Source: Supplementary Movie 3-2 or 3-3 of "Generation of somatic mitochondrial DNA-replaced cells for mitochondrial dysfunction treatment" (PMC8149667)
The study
The authors try to replace the mitochondrial DNA of cultured human fibroblasts by first cutting it with a mitochondria-targeted endonuclease (XbaIR), then coincubating the cells with isolated donor mitochondria.

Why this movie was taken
It is a comparison condition without mtDNA reduction. Normal human dermal fibroblasts (NHDFs), either naïve (3-2) or mock-transfected with a plasmid lacking XbaIR (3-3), are coincubated with isolated mitochondria carrying DsRed2 (red; marks donor mitochondrial protein, not mtDNA). Red fluorescence is overlaid on phase images in a single panel. A little green is visible in the first frame; its source is not stated, though the authors also made an EGFP control plasmid. Time-lapse from the beginning of coincubation, one frame every 30 min, 288 frames; the printed clock runs from 0 to 143 h 30 min. Scale bar 250 µm.

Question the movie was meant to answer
What happens to the donor mitochondria, and to the cells, over six days when the recipients' own mtDNA has not been reduced?

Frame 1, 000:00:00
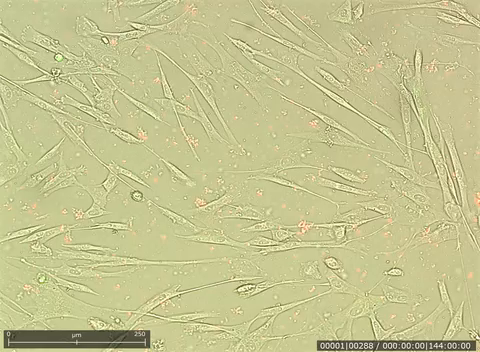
Dermal fibroblasts are adherent, migratory connective-tissue cells. Their energy comes partly from mitochondria whose respiratory chain depends on the cells' own mtDNA, which here has not been cut. Isolated mitochondria have just been added, carrying DsRed2 as a protein tag. Other cultured cells are known to take up such particles, often by macropinocytosis, after which they may escape into the cytoplasm or be degraded in lysosomes. The experiment asks which fate prevails when the recipients have no mtDNA deficit, though DsRed2 can report only the donor protein, not whether donor genomes persist or replicate.

At time zero the fibroblasts look healthy and subconfluent: most are spread, bipolar spindles, some in loosely parallel groups, with open substrate left for migration and division. A few rounded, refractile cells could be dividing, detaching or dying. The donor mitochondria lie mostly in irregular clumps tens of micrometres or less across, far larger than single organelles, so the preparation has probably aggregated. Many clumps sit on bare substrate and others touch cell edges or tips; contact here is not evidence of uptake. Weak non-DsRed2 signal in two round bodies and a few spread cells might be EGFP from mock transfection, but autofluorescence would also explain it.

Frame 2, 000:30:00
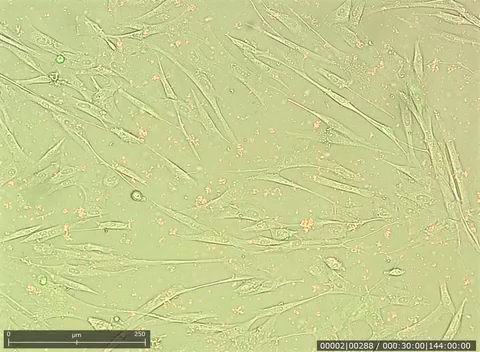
The donor mitochondria are probably still settling onto the culture: fine DsRed2-positive specks are now more numerous over both cells and bare substrate, while most large clumps remain near their earlier positions. Better focus could add to the apparent increase, and the DsRed2 protein cannot have been newly made by recipients that never received its gene. Specks overlying cells may be on the surface or inside, so uptake is still unproven.

The fibroblasts stay attached and motile, with no wave of rounding or detachment to suggest acute toxicity. In the aligned group near the right edge, cells shift by roughly ten to a few tens of micrometres, and the uppermost spindle now looks shorter, broader and more separate from its neighbours. Such changes fit protrusion and tail retraction by actomyosin. Several cells look flatter, though a focus change could also lower their contrast. The weak non-DsRed2 signal persists in the same cell there, without settling its source.

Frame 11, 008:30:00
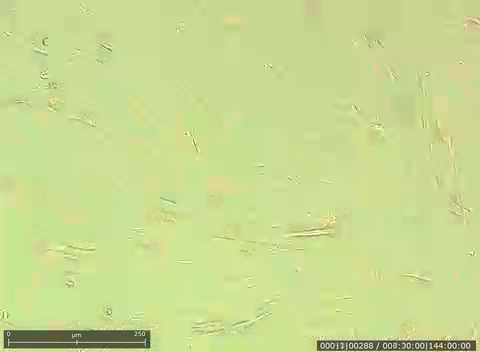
A fibroblast in the upper right, beside the aligned group, probably completes mitosis, which would mean that at least this cell can still cycle with donor mitochondria around it. It is a long spindle at 2 h, becomes round and refractile by 3 h while keeping thin processes at both ends, and by about 4 h two bright elongated bodies lie end to end in its place. In dividing cells, rounding comes from cortical actomyosin tension and osmotic swelling, and daughters then respread. Transient contraction is less likely, given the paired bodies.

Up to 3 h, the other fibroblasts stay attached and keep shifting position, and DsRed2 clumps increasingly lie along cells. Migrating cells may be sweeping up particles that stick to their surfaces, but internalisation remains unproven.

The near-disappearance of cells and DsRed2 by about 5 h reflects loss of video detail in blocks, so it shows neither death nor clearance, and the daughters' fate cannot be read.

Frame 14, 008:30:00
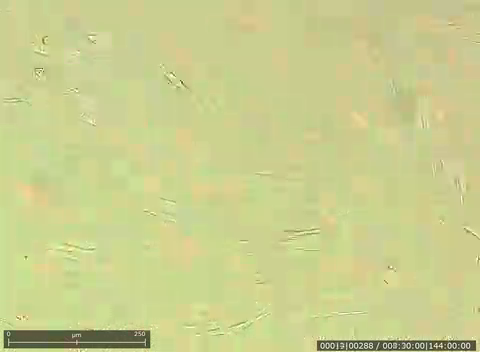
A fibroblast left of the upper centre probably contracts, and may be dividing. At about 6 h a compact, refractile body about 40 µm long appears where only a faint spindle could be traced, and 30 min later it is a lobed, bright chain about 70 µm long. Mitotic rounding followed by daughters separating along the spindle axis would explain this, as would transient actomyosin contraction in a migrating cell. Neither a cleavage furrow nor two distinct daughters can be made out, so this is weaker evidence of cycling than the earlier division.

Elsewhere, some spindle fibroblasts, including the one below centre, keep nearly the same position and orientation, consistent with continued adhesion. Video detail is too degraded for fading cell outlines or DsRed2 to indicate detachment, uptake or degradation.

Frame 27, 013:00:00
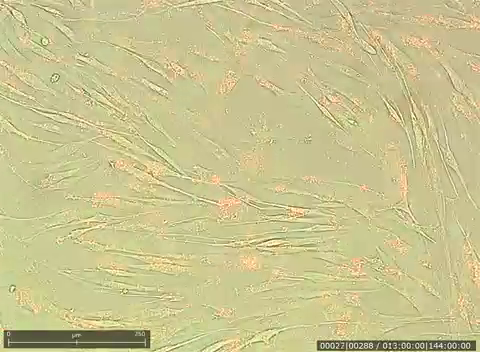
The fibroblasts are still spread, aligned and cycling about 13 h into coincubation, so donor mitochondria cause no visible wave of acute toxicity. Recovered image detail supports the earlier reading that the cells and DsRed2 never disappeared.

Three cells pass through what is very probably mitosis. At lower right, one is round at 7 h, is two round bodies at 7.5 to 8 h, and is flattening by 9 h. Near the centre, one is round at 7.5 h and replaced by two end-to-end bodies at 8 h. Beside the right-hand bundle, a spindle rounds at 10.5 h, two bodies lie together at 11 h, and spread, branched cells occupy their place from 11.5 h. Rounding, doubling and respreading within one to two hours fit mitosis better than contraction.

Much of the DsRed2 now lies over cells, often as granular streaks along their long axes. Adhesion to migrating cells, followed by some endocytosis, probably explains this, but phase overlay cannot separate surface from interior. Some compact clumps persist, including one that a fibroblast extends across.

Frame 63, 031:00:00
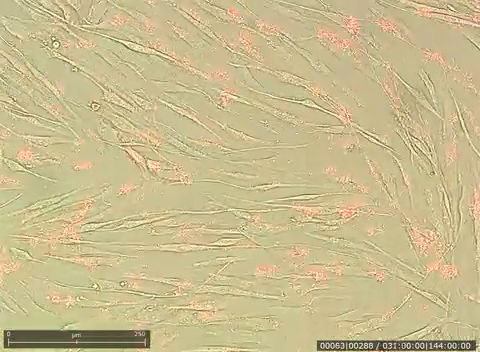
Between 13 and 31 h the fibroblasts both divide and colonise the open substrate of the upper centre. At least six cells go through a clear mitosis, rounding into a refractile body or pair that respreads as two cells within about an hour or two: to the right of the upper centre at about 15 h and 20 to 21 h, near the centre at 23 to 25 h, in the right-hand bundle at 26.5 h, and on the left at 27 to 27.5 h and 30 to 30.5 h. In the last, a cell overlain by DsRed2 granules divides and both daughters still carry granules at 31 h. Donor material therefore does not prevent division, and its protein can be shared between daughters. Spindles also enter the gap from its edges, and migration with contact guidance probably does much of the filling.

DsRed2 is less scattered as fine specks and more gathered into granular patches that shift with the cells, and its visible area rises at least twofold. The recipients lack its gene, so this probably reflects capture of particles, by endocytosis or surface clustering, and their gathering near nuclei. Red proteins of this family can stay fluorescent in lysosomes (PMC3931630), so persistence does not mean working mitochondria.

Two small round bodies among the upper-left fibroblasts persist throughout, too long for mitosis; they are probably dead cells or debris.

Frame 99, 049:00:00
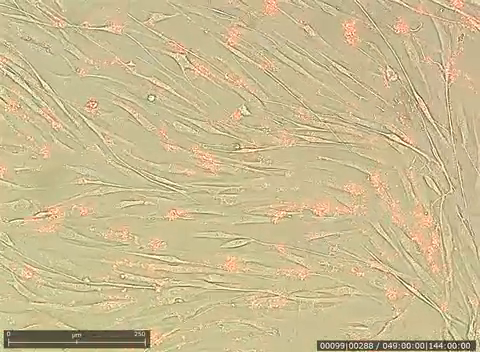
The fibroblasts keep dividing while they move from colonising open substrate to forming aligned sheets. Between 31 and 49 h, spindles extend across much of the gap on the left, and the upper diagonal cells converge on the right-hand bundle. Contact guidance and crowding would explain this ordering, with migration and division both supplying cells. At least four cells round up, become two refractile bodies within about 30 min, and then flatten: at the lower edge at 35 to 35.5 h, among the upper-left spindles at 38.5 to 39 h, and twice in the left gap, at 41.5 to 42 h and 45.5 to 46 h. A fifth is round in the right-hand bundle at 47.5 h, with no pair resolved.

A lens-shaped cell below the centre barely moves from 34 to 49 h, too long for normal mitosis, so it may be stalled or poorly spread; compact, refractile shape alone is therefore weak evidence of division.

DsRed2 remains in granular patches along cells and covers about the same area as at 31 h, so the donor protein persists, but its location is unresolved. Of the two upper-left round bodies, one drifts nearly 200 µm after 37 h, perhaps carried by fibroblasts; the stationary one gains DsRed2, perhaps by adhesion or from an overlying cell.

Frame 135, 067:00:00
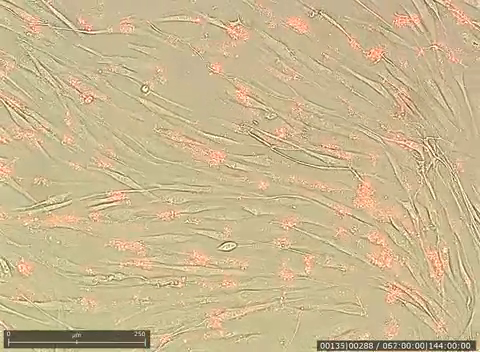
The fibroblasts keep remodelling their aligned sheet, still divide within it, and donor protein travels with this flow. In the upper right, a spindle rounds at 53 h, becomes two bodies at 53.5 h and flattens by 54 h. Toward the lower right, an elongated DsRed2 patch moves roughly 100 µm into the converging stream between 49 and 67 h, compacts by about 58 to 61 h, then lengthens along the diagonal cells. Intracellular cargo in a turning fibroblast would explain this, which modestly favours uptake, although a surface-bound cluster could be dragged the same way. Visible DsRed2 area grows by nearly half, probably because cells go on gathering donor particles, though changing focus may contribute.

The upper centre thins as spindles leave, opening substrate again by 67 h; migration into neighbouring streams probably outpaces local division. Near the centre, a spindle's upper end breaks away at about 64 h, leaving small granular bodies, and its line becomes a dark, taut strand, as a retracting or dying cell would.

The lens-shaped cell below the centre stays in place and becomes shorter and more refractile, suggesting retraction or failing adhesion rather than mitosis. Bead-like swellings along a lower-left spindle, evident from about 64 h, might be local retraction or injury. Most fibroblasts remain spread, so there is still no widespread toxicity.

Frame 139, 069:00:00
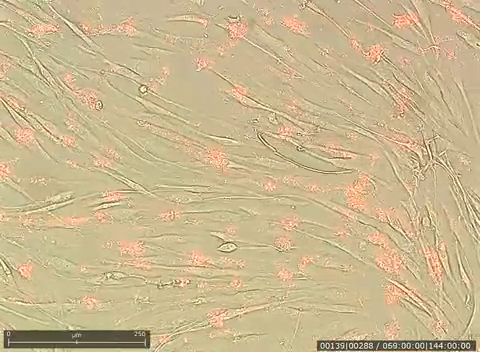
One slender fibroblast near the centre is probably losing attachments one by one. Its fine process to the large DsRed2 patch disappears within 30 min of 67 h, and by 68.5 to 69 h its upper end has pulled about 20 µm clear of a cluster of small bodies, leaving a smooth, bowed strand. Rapid adhesion failure followed by slower actomyosin retraction would explain this. The strand keeps most of its length, so complete recoil or death is not shown. The released patch loosens and shifts slightly, perhaps because a pull on it has ended.

Just above, a fibroblast probably advances back into the open upper centre. DsRed2 at its tip moves about 30 µm in 2 h, with a fine process linking it to a second patch, again consistent with carried cargo, internal or surface-bound.

The upper-left round body shifts about 20 µm and now sits beside DsRed2 rather than under it, favouring an overlying cell as the earlier signal's source. Donor protein otherwise persists.

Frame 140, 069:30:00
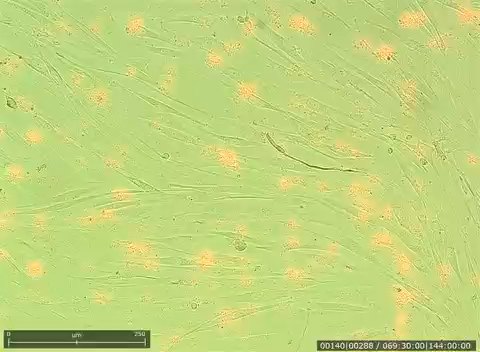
The culture was probably disturbed here, most likely by a medium change, and that acts as a crude test of attachment. Within 30 min the whole field shifts by nearly 20 µm and the background jumps everywhere, including on bare substrate, so neither is migration nor EGFP expression. Fainter cell outlines fit altered focus rather than sudden flattening.

Both upper-left round bodies leave their places, and small round bodies appear elsewhere. Loose dead cells or debris would be moved like this, as the earlier reading suggested. DsRed2 stays where one body lay, strengthening the case for an overlying fibroblast as its source. The dark branched tangle in the right-hand stream largely disappears, as does the lower-left beading, so these may have been attached debris rather than cell injury.

The fibroblast sheet and most DsRed2 patches remain after allowing for the shift. Donor protein is therefore probably firmly bound or internalised, but this cannot separate the two. The bowed strand and lens-shaped cell also stay, the latter now looking rounder, perhaps through lost adhesion or defocus.

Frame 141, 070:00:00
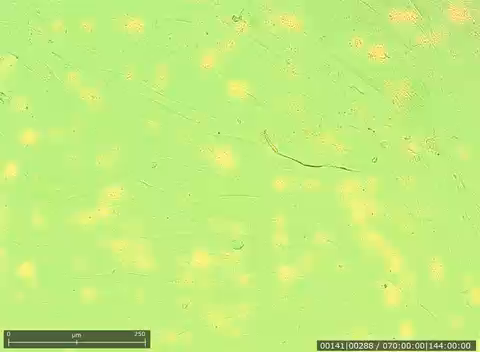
Fibroblast behaviour is mostly unreadable here, but the disturbance probably has not ended. Background brightens again, even over bare substrate, while most cell outlines vanish within 30 min. Degraded phase contrast after the disturbance explains this better than mass detachment, because the DsRed2 patches keep their arrangement as the whole culture slides about 13 µm back toward its former position, and a dying sheet would probably round up or shed debris. A companion culture in the same study brightens at the same time while its cells stay in view, which fits an optical cause.

A small round body left of centre moves about 20 µm relative to the sheet, like loose debris. The formerly lens-shaped cell follows the sheet's return by only about 4 µm, so it too moves relative to its neighbours and is probably only loosely tethered. Donor protein persists; its patches look paler against the brighter background, which does not indicate degradation, and their location in or on cells remains unresolved.

The bowed strand stays dark and sharp as neighbouring fibroblasts fade, unlike ordinary thin cytoplasm. Because it formed where a spindle had lain, it is more likely a taut, retracted or dead cell remnant than a foreign fibre.

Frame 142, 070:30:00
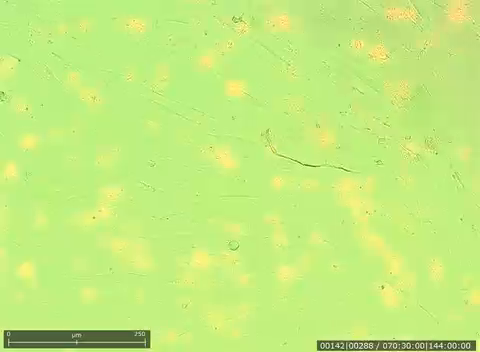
The fibroblast sheet probably stayed attached through the disturbance. Toward the upper right, where the background starts to fall back, several spindle edges become easier to see in their earlier places and orientations. Cells that had detached would not reappear so, which supports degraded phase contrast as the cause of the earlier fading. Most of the sheet is still too faint to judge.

The field barely shifts, and most small round bodies stay within several micrometres, so the fluid has probably come to rest. The formerly lens-shaped cell moves about 11 µm, catching up with the sheet's earlier return as a loosely tethered cell would. It now shows a nearly circular outline about 20 µm across, consistent with loss of spreading, though focus may contribute. One body beside the bowed strand changes outline in place, as loose debris turning over would. The strand is essentially unchanged.

Most DsRed2 patches hold their places, so donor protein persists. One just above the strand shortens from an elongated streak to a compact spot; cell retraction could gather it, but image degradation could also hide its tail.

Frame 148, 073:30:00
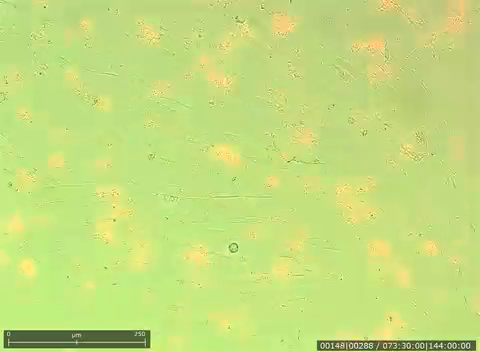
The fibroblasts keep migrating after the disturbance, so the sheet is alive as well as attached. Left of centre, a granular cell end or attached body moves steadily along the aligned spindles, nearly 50 µm in 3 h, a typical fibroblast crawling speed. Long parallel spindles become visible beside it as contrast partly recovers. Above centre, the DsRed2 spot that had become compact moves about 35 µm and again becomes a granular streak, as cargo in a cell that retracts and re-extends would, though image recovery may add to the change.

The bowed strand is intact at 71 h, kinks and fades by 71.5 h, and is mostly gone by 72 h, leaving a bent remnant of about 60 µm. Recoil of a tensioned cell process or dead remnant would explain this, as expected if it came from a fibroblast that had lost its attachments.

The round cell below the centre stays put and circular, now more than 3 h, too long for ordinary mitosis. Donor protein persists, still without proof of uptake.

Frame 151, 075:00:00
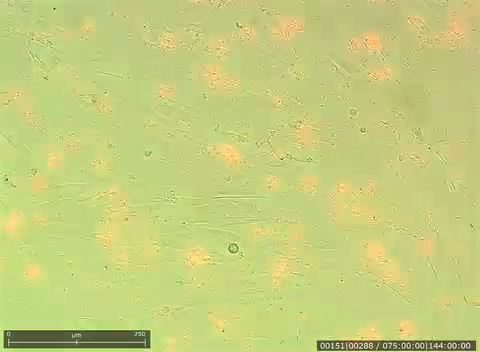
The fibroblast sheet has come through the disturbance with its alignment intact. As the background falls toward its earlier level, long parallel spindles become visible again left of and below the centre, and diagonal ones toward the right, in the orientations they held before. Their gradual, field-wide return fits recovering phase contrast rather than mass respreading.

Migration continues, but unevenly. Toward the upper left, a DsRed2 patch and its granules shift together by about 30 µm, mostly after 74 h, as cargo in or on a crawling fibroblast would. The granular cell end left of centre, which had been advancing, stays in place for 1.5 h, so it has paused or was a body carried by a neighbour.

In the right-hand stream, a compact granular cell lengthens by 75 h, probably respreading. Its DsRed2 weakens within 30 min, too abruptly to call degradation given the block-coded colour. Nearby, a pale round body moves about 12 µm in the last half hour, like loosely held debris, while the round cell below the centre remains fixed and unspread. Elsewhere, donor protein persists.

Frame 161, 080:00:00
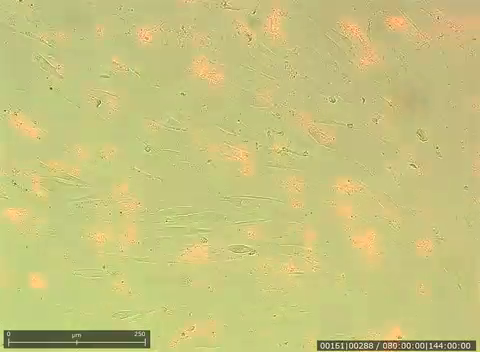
The round cell below the centre re-enters the sheet, which shows that it was alive and still able to adhere. It stays circular until about 77.5 h, loses its dark refractile rim and becomes a pale oval by 78.5 h, then elongates by 80 h into a spindle about 50 µm long, aligned with its neighbours. Renewed integrin adhesion and actin-driven spreading probably explain this. Only one cell is evident, so ordinary division is unlikely, though delayed mitotic exit without division is possible. This corrects my reading of progressive failing adhesion.

To the right of centre, a long process bearing DsRed2 crosses the field at 78.5 to 79 h; by 80 h a shorter, broader spindle lies there, probably the same cell contracting, with granules within its outline. That modestly favours uptake without proving it. Toward the lower right, an elongated DsRed2 patch gathers into a compact one, as cargo in a retracting cell would. Donor protein persists, with no obvious clearance.

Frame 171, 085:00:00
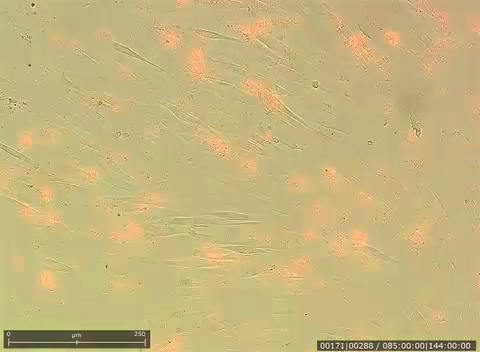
The fibroblasts are migrating along a diagonal axis within the sheet, and donor protein probably rides with a cell body. The broad, contracted spindle right of centre lengthens again from about 81.5 h. Its DsRed2 granules travel roughly 100 µm up the stream by 85 h, leaving slender processes behind. Adhesion at the leading end, with the rear still anchored, would explain this stretched shape. Granules that stay with the advancing body rather than spreading along the tail suggest perinuclear cargo, which favours uptake, though dragging at the surface is still possible. Nearby round bodies drift in opposite directions along the stream, so neighbouring cells probably move past one another and the field is not simply drifting.

The re-spread cell below the centre keeps elongating, roughly doubling to about 100 µm, which strengthens the case for its recovery.

Left of centre, one DsRed2 patch resolves into two by 85 h; diverging cells could explain this, but no division is visible. Donor protein persists overall, and the clearer outlines mostly reflect phase contrast returning.

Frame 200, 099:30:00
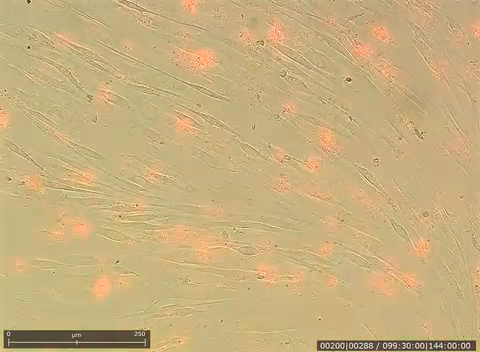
The fibroblasts now form a nearly continuous, aligned sheet, but individual cells still divide and move along it in both directions. Left of the upper centre, a spindle rounds at 97 h, lies as two bodies end to end at 97.5 to 98 h, and by 98.5 h the two are apart and flattening; this is a clear mitosis late in coincubation, so crowding and donor material have not stopped the cycle.

The DsRed2-bearing cell that had advanced up the stream probably reverses. Its patch travels about 130 µm back down, drawn into a streak, and by 94.5 h is compact and almost stationary. Its former trailing process marked the route, so a bipolar fibroblast has probably switched its leading end. On the left, patches separate in opposite directions while one neighbour stays put, and a lower-left patch covers roughly 70 µm between 87.5 and 90 h, then slows. Such independent movement fits crawling cells better than sheet drift and supports internal cargo, though surface attachment remains possible.

In the upper centre, two patches merge by 92 h, probably because cells converge or overlap; fusion need not be invoked. The re-spread cell below the centre shortens again and is a broad oval by about 95 to 99 h, so its recovery is not stable. Donor protein shows no obvious clearance at 99.5 h.

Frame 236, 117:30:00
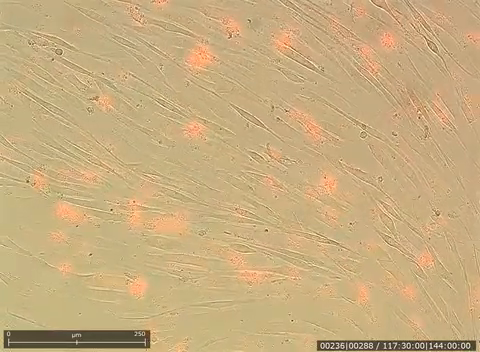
The fibroblasts keep their aligned order while individual cells crawl in bouts, so the sheet is ordered but not locked. At lower left, the bright DsRed2 patch stays nearly still until about 102.5 h, moves roughly 70 µm by 111.5 h, then stalls. Right of centre, two neighbouring patches separate at different times: the lower advances and stops by about 105.5 h, while the upper lengthens along the spindle axis and moves off only after 111.5 h. Cycles of protrusion, adhesion and rear release in separate cells would explain this, again favouring internal cargo without proving it.

Left of centre, two patches run together into a band around 111.5 h and are distinct again by 114.5 h. Cells sliding past or over one another explain this better than fusion, supporting my reading of the earlier merger.

In the upper centre a spindle probably divides: it rounds at 100.5 h, and at 101 h two touching round bodies lie about 50 µm along the stream and then drift on, so a poorly attached doublet is also possible. The once-recovered cell below the centre stays a compact oval until about 113 h and then draws out again into a spindle, which shows slow cycles of retraction and spreading rather than mitosis. Donor protein persists at 117.5 h over only a slightly smaller area.

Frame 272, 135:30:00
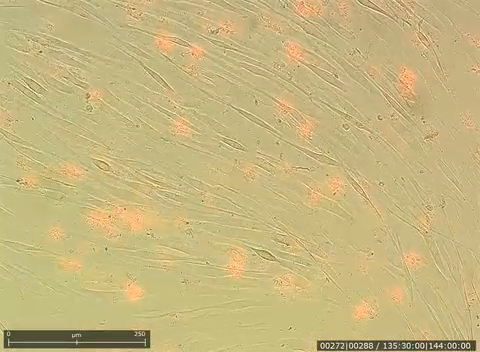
The fibroblasts keep sorting their donor material as they crawl along the aligned sheet. Just left of the upper centre, one large DsRed2 patch broadens by 123.5 h and becomes two by 126.5 h, about 60 µm apart; right of centre, an elongated patch also resolves into two. Overlapping cells sliding apart would explain both. Division sharing cargo between daughters is possible, but no rounded pair is evident.

On the left the reverse happens: a patch moves about 55 µm rightward and joins its neighbours in a band by about 129.5 h, probably as cells crowd together, while the brightest patch at lower left stays apart and almost still. The band's right end dims, which could reflect dispersal, departure, defocus or degradation. In the upper right, a patch moves about 80 µm down the stream by 129.5 h, then slows.

The fibroblast below the centre that had retracted and re-extended before becomes lens-shaped once more and stays compact through 135.5 h, too long for ordinary mitosis, so it is probably chronically poorly spread. DsRed2 elsewhere persists; its paler tone accompanies a background shift, so it does not show degradation.

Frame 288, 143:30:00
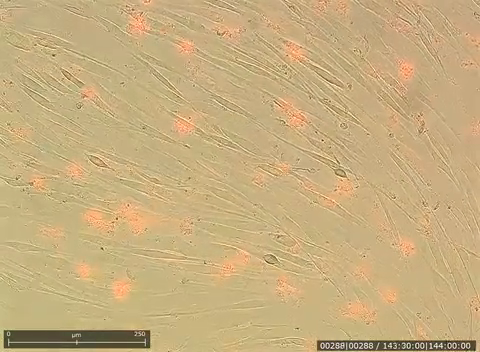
The fibroblasts end the six days alive, aligned and still moving. Near the upper left, a DsRed2 patch waits until about 139.5 h, then travels some 50 µm up the stream, widening the gap from its slower neighbour as separate crawling cells would. Below the centre, a patch resolves into two by 137 h that later draw together, while the pair right of centre converges. Cells sliding past one another explain both.

The lens-shaped cell below the centre retracts to a near-round body by 137 h and stays so, probably stalled or poorly attached. A second cell, at the end of a long process right of centre, becomes compact by 141 h; mitosis cannot be excluded, but no daughters appear. The left-hand lens-shaped cell shortens, then lengthens, so it remains contractile.

Donor protein persists to 143.5 h without visible widespread toxicity. Its movement with cells favours uptake, but neither internalisation, mitochondrial function nor donor mtDNA's fate is shown.

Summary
Human dermal fibroblasts, whose own mtDNA is uncut, live here beside isolated mitochondria tagged with DsRed2 protein. At 0 h the cells are subconfluent spindles, and the mitochondria form scattered clumps, many on bare substrate. By 13 to 31 h donor protein is gathered into granular patches along cells, probably through adhesion and endocytosis followed by transport toward the nucleus, and its visible area keeps growing to 69 h. The fibroblasts crawl, colonise open substrate and divide: cells round, double and respread repeatedly, at 3 to 4 h, 7 to 11 h, at least six times between 15 and 31 h, four times between 35 and 46 h, at 53 h, and again at 97 to 98 h. From 31 to 67 h contact guidance and crowding order them into aligned streams. A disturbance at 69.5 h, probably a medium change, displaces loose bodies but leaves the sheet and most patches; phase contrast then recovers gradually. From 80 to 143.5 h the cells form a nearly continuous sheet in which individuals advance, pause and reverse, carrying DsRed2 with them. No widespread rounding or detachment is seen.

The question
Partly answered. The cells tolerate the donor material: they remain attached, aligned and motile from 0 to 143.5 h and go on dividing, with clear mitoses up to 97 to 98 h. Fewer are seen after 54 h, but image loss after 69.5 h and crowding could both contribute. Donor protein becomes cell-associated (compare 0 and 31 h), persists through the disturbance (69.5 to 70 h), and is still obvious at 143.5 h, although its visible area is roughly a quarter smaller at 130 to 140 h than at 90 to 100 h; dilution, turnover or a shifting background could explain that. Patches that travel and reverse with single cells (81.5 to 94.5 h), and granules carried by both daughters of one division (30 to 31 h), favour uptake. Internalisation, mitochondrial function and donor mtDNA survival are not shown; red proteins of this family can stay fluorescent in lysosomes (PMC3931630), so DsRed2 could outlast its mitochondria. Whether intact mtDNA limits replacement needs the XbaIR comparison, and the frames cannot distinguish naïve from mock-transfected cells.

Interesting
1. Donor protein is unevenly shared: at 143.5 h bright compact patches lie among many fibroblasts with little visible signal. Uptake may vary between cells, aggregates may limit access, or division may pass cargo on unequally. The unevenness is fairly certain, its cause is not. Dispersed versus clumped mitochondria, confocal imaging with membrane and LAMP1 labels, lineage tracking, and sorting by DsRed2 followed by donor-haplotype sequencing would test this.

2. One cell below the centre cycles slowly between compact and spread without dividing: lens-shaped from 34 h, circular within an hour or so of the disturbance, a spindle again by 80 h, oval from about 95 to 113 h, extended by about 117 h, and near-round again from 137 h. It is probably weakly adherent rather than dying. The sequence is fairly certain, its cause is not. Histone and paxillin reporters, with controlled medium changes, would separate poor adhesion from a stalled cycle.

3. The sheet's axis turns: spindles around and below the centre run nearly crosswise at 31 h (within about 5° of horizontal) but tilt by about 15 to 20° more at 143.5 h. Neighbouring streams may impose their alignment as crowding grows. I am fairly sure of the turn. Orientation mapping at several densities, with and without myosin inhibition and donor mitochondria, would test it.

